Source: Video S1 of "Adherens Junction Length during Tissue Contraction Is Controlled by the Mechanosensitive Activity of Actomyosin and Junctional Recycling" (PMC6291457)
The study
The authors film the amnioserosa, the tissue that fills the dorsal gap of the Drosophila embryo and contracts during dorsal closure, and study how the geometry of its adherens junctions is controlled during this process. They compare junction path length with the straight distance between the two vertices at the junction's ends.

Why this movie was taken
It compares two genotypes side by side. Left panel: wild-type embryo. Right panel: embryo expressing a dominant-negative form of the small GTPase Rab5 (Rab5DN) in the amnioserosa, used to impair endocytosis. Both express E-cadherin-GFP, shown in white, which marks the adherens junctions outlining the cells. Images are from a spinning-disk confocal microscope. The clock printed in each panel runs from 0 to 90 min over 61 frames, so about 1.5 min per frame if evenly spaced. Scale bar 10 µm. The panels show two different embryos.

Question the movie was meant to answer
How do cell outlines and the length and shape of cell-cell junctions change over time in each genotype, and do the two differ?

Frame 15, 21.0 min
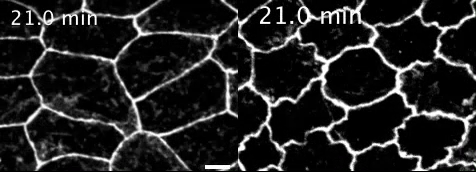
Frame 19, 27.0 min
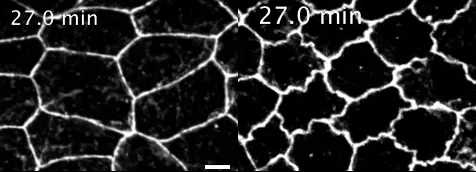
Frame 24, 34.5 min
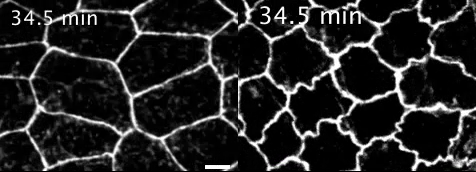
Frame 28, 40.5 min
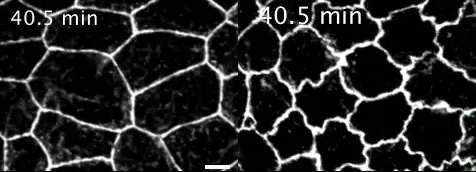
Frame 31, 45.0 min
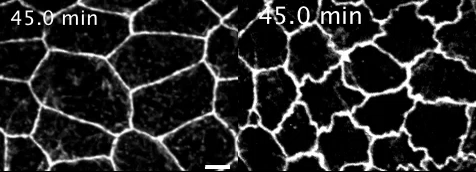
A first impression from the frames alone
Faint E-cadherin strands bridge bent borders like chords. Seen: several thin, faint lines do not follow the bright junction but run beside it or cut nearly straight across a bend. One lies inside the central cell's lower-left border from about 33 min and spans the corner after that border turns angular at 43–61 min. Another crosses a corner of the star-shaped cell at 21 min and recurs near its lower-right vertex until about 63 min. A third lies inside the cell below the central cell at 76–90 min. The notes mention only the star-shaped cell's strand, as a tubule or medial E-cadherin. Inference: the repeated chord-like geometry suggests a taut element joining two points of a slack junction, such as a medial actin bundle carrying E-cadherin, or the edge of a tilted lateral face at another depth. If taut, it could be what pulls borders into angular steps.

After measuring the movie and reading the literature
Faint cadherin lines beside bent cell borders
In one fly embryo with blocked endocytosis, faint lines of the adhesion protein E-cadherin run just inside two measured bent cell borders for about 25 to 40 minutes; whether they pull on the borders is untested, and the likeliest reading is membrane folds or sloping side walls, a kind of structure already reported in these cells.

Whether these lines carry tension is untested: no cut, F-actin, membrane marker or z-stack is available, and the Rab5DN myosin movie showed no matching strand to score.

The amnioserosa shrinks while its junctions must lose length. With endocytosis impaired by Rab5DN, borders keep excess length and ruffle. The first reader saw faint E-cadherin lines beside bent borders and suggested taut chords that pull borders into steps.

Lines exist. At raised gain all three named examples appear; 2 of 3 are persistent and one-sided by measurement. In the central cell the line is detected in 23 of 28 frames between 24 and 66 min, about 2.7 µm inside, against 1 of 28 on the other side. In the cell below it is absent in 12 of 12 earlier frames and present in 17 of 17 from 66 min, about 3.1 µm inside, with 0 of 17 opposite. Injected lines of amplitude 40 are found in 16 of 16 trials, of amplitude 20 in about 4 of 16. The star-cell strand is intermittent, and random-line ranking was mixed for all three. The central border also scored 0.47 in the first 11 frames, so that onset is uncertain.

Repeated chord geometry is not shown beyond these. Strongly bent borders carry more line signal on the chord side when frames are pooled, but per border only 15 of 26 do (p=0.26), and 13 of 24 without the named two. Parallel ridges are no rarer in wild type (0.147 v 0.111), though speckle contributes.

The mechanical reading is not supported. In 2 of 2 measured borders the line precedes a loss of straightness, which a pulling element would predict, but one had been bent before. Across it, vertices move apart, 37.8 to 42.1 px, while the contour lengthens, 40.2 to 46.7 px. Over all borders line signal does not predict straightness change 3 or 5 frames later. Association in one embryo cannot exclude a short taut chord.

The source passages, legends and Figures 1, 3 and 4 I examined do not mention strands; Figure 1A, which shows this experiment, marks none. Figures 2, 5, 6 and supplementary images were not opened. The nearest paper, Mateus 2011, reports E-cadherin-GFP structures just basal to junctions, and apical folds, in this tissue, with the former in both wild type and AS>Rab5DN. Roeth 2009 describes tubular E-cadherin invaginations.

My inference is folds, invaginations or a sloping lateral face (about 0.7 together, not separable; the area-pulse test did not support a tilting face). New is only the lifetime and one-sided position, in two borders.

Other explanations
(a) Taut actomyosin/E-cadherin bundle pulling the border into steps, about 0.1. The needed tests (cut; actin or myosin on the strand) could not be run. For: the line precedes a fall in straightness in 2 of 2 measured borders: 21/25 line at f45-46 with straightness 0.98, then 0.91-0.92 at f51-53; 14/20 line by f24 at 0.97, then 0.85 at f34. Weakening that: 14/20 was already bent (0.85-0.89) in f4-11, so its later bend is partly a return. Against: while the line is present, 14/20 vertices move APART (37.8 px in f18-24 to 42.1 in f39-45) and its contour lengthens (40.2 to 46.7); over all borders line score does not predict straightness change (rho 0.017, p=0.58 at 3 frames; 0.004, p=0.91 at 5). Not decisive: 14/20 is slightly more bent in f46-54 (0.865, line score 0.14) than in f32-38 (0.882, score 0.49), but the line score is still 0.30-0.39 at f51-54. 21/25 end-to-end distance falls slightly, as either contraction or pulling would give. Vertex distance does not test a short chord between inner points.
(b) E-cadherin left on the old border path as the junction moves outward, about 0.1. For: in cell 25 the line stays smooth while the border buckles. Against: it is already about 3 µm inside at f46 while the border is nearly straight. Untested.
(c) Noise, compression or display alone: about 0.03 for lines 1 and 3 (23 of 28, 17 of 17 frames, one side only); perhaps 0.2 for single star-cell sightings.
(d) Actin-rich filopodia/lamellipodia carrying E-cadherin along the border, about 0.07: abnormal ones are reported in Rab5DN amnioserosa, but lines lasting tens of minutes parallel to a border would be unusual (inference).

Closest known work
NEAREST: PMC3077405 (Mateus 2011), opened: same tissue, AS>Rab5DN and wild type, DE-cadherin-GFP. Fine structures project from cell boundaries just basal to the junctions in both genotypes, read as filopodia or membrane invaginations; apical folds fuse into thick projections. Left as new here: only the geometry and lifetime, a line about 3 µm inside and along one side of a border for 25-40 min, in 2 borders. The supplementary figure (S3D-I) that shows those structures was not seen, so even this could be in it.
PMC2763285 (Roeth 2009), opened: wild-type amnioserosa, DE-cadherin in tubular invaginations, mostly in the junction plane, some more basal, some giving off vesicles. Same: E-cadherin lines off the junction. Differs: wild type, no bend geometry in passages read.
PMC6291457 (source), opened: ruffles, no strands found.

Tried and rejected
Shuffled-pixel null for an interior line detector: null exceeded the real count, probably because variance rescaling inflated bright pixels; discarded. Random-line ranking: mixed, with snapping to junction edges; kept only as support. Area-pulse test: not significant. Chord-side bias: large pooled over frames, carried much by one border, not significant per border. mmc8 myosin: no E-cadherin strand found to score, so colocalisation untested. Parallel doublets in mmc4 seen after three-frame averaging are absent from single frames, so not counted as a repeat.

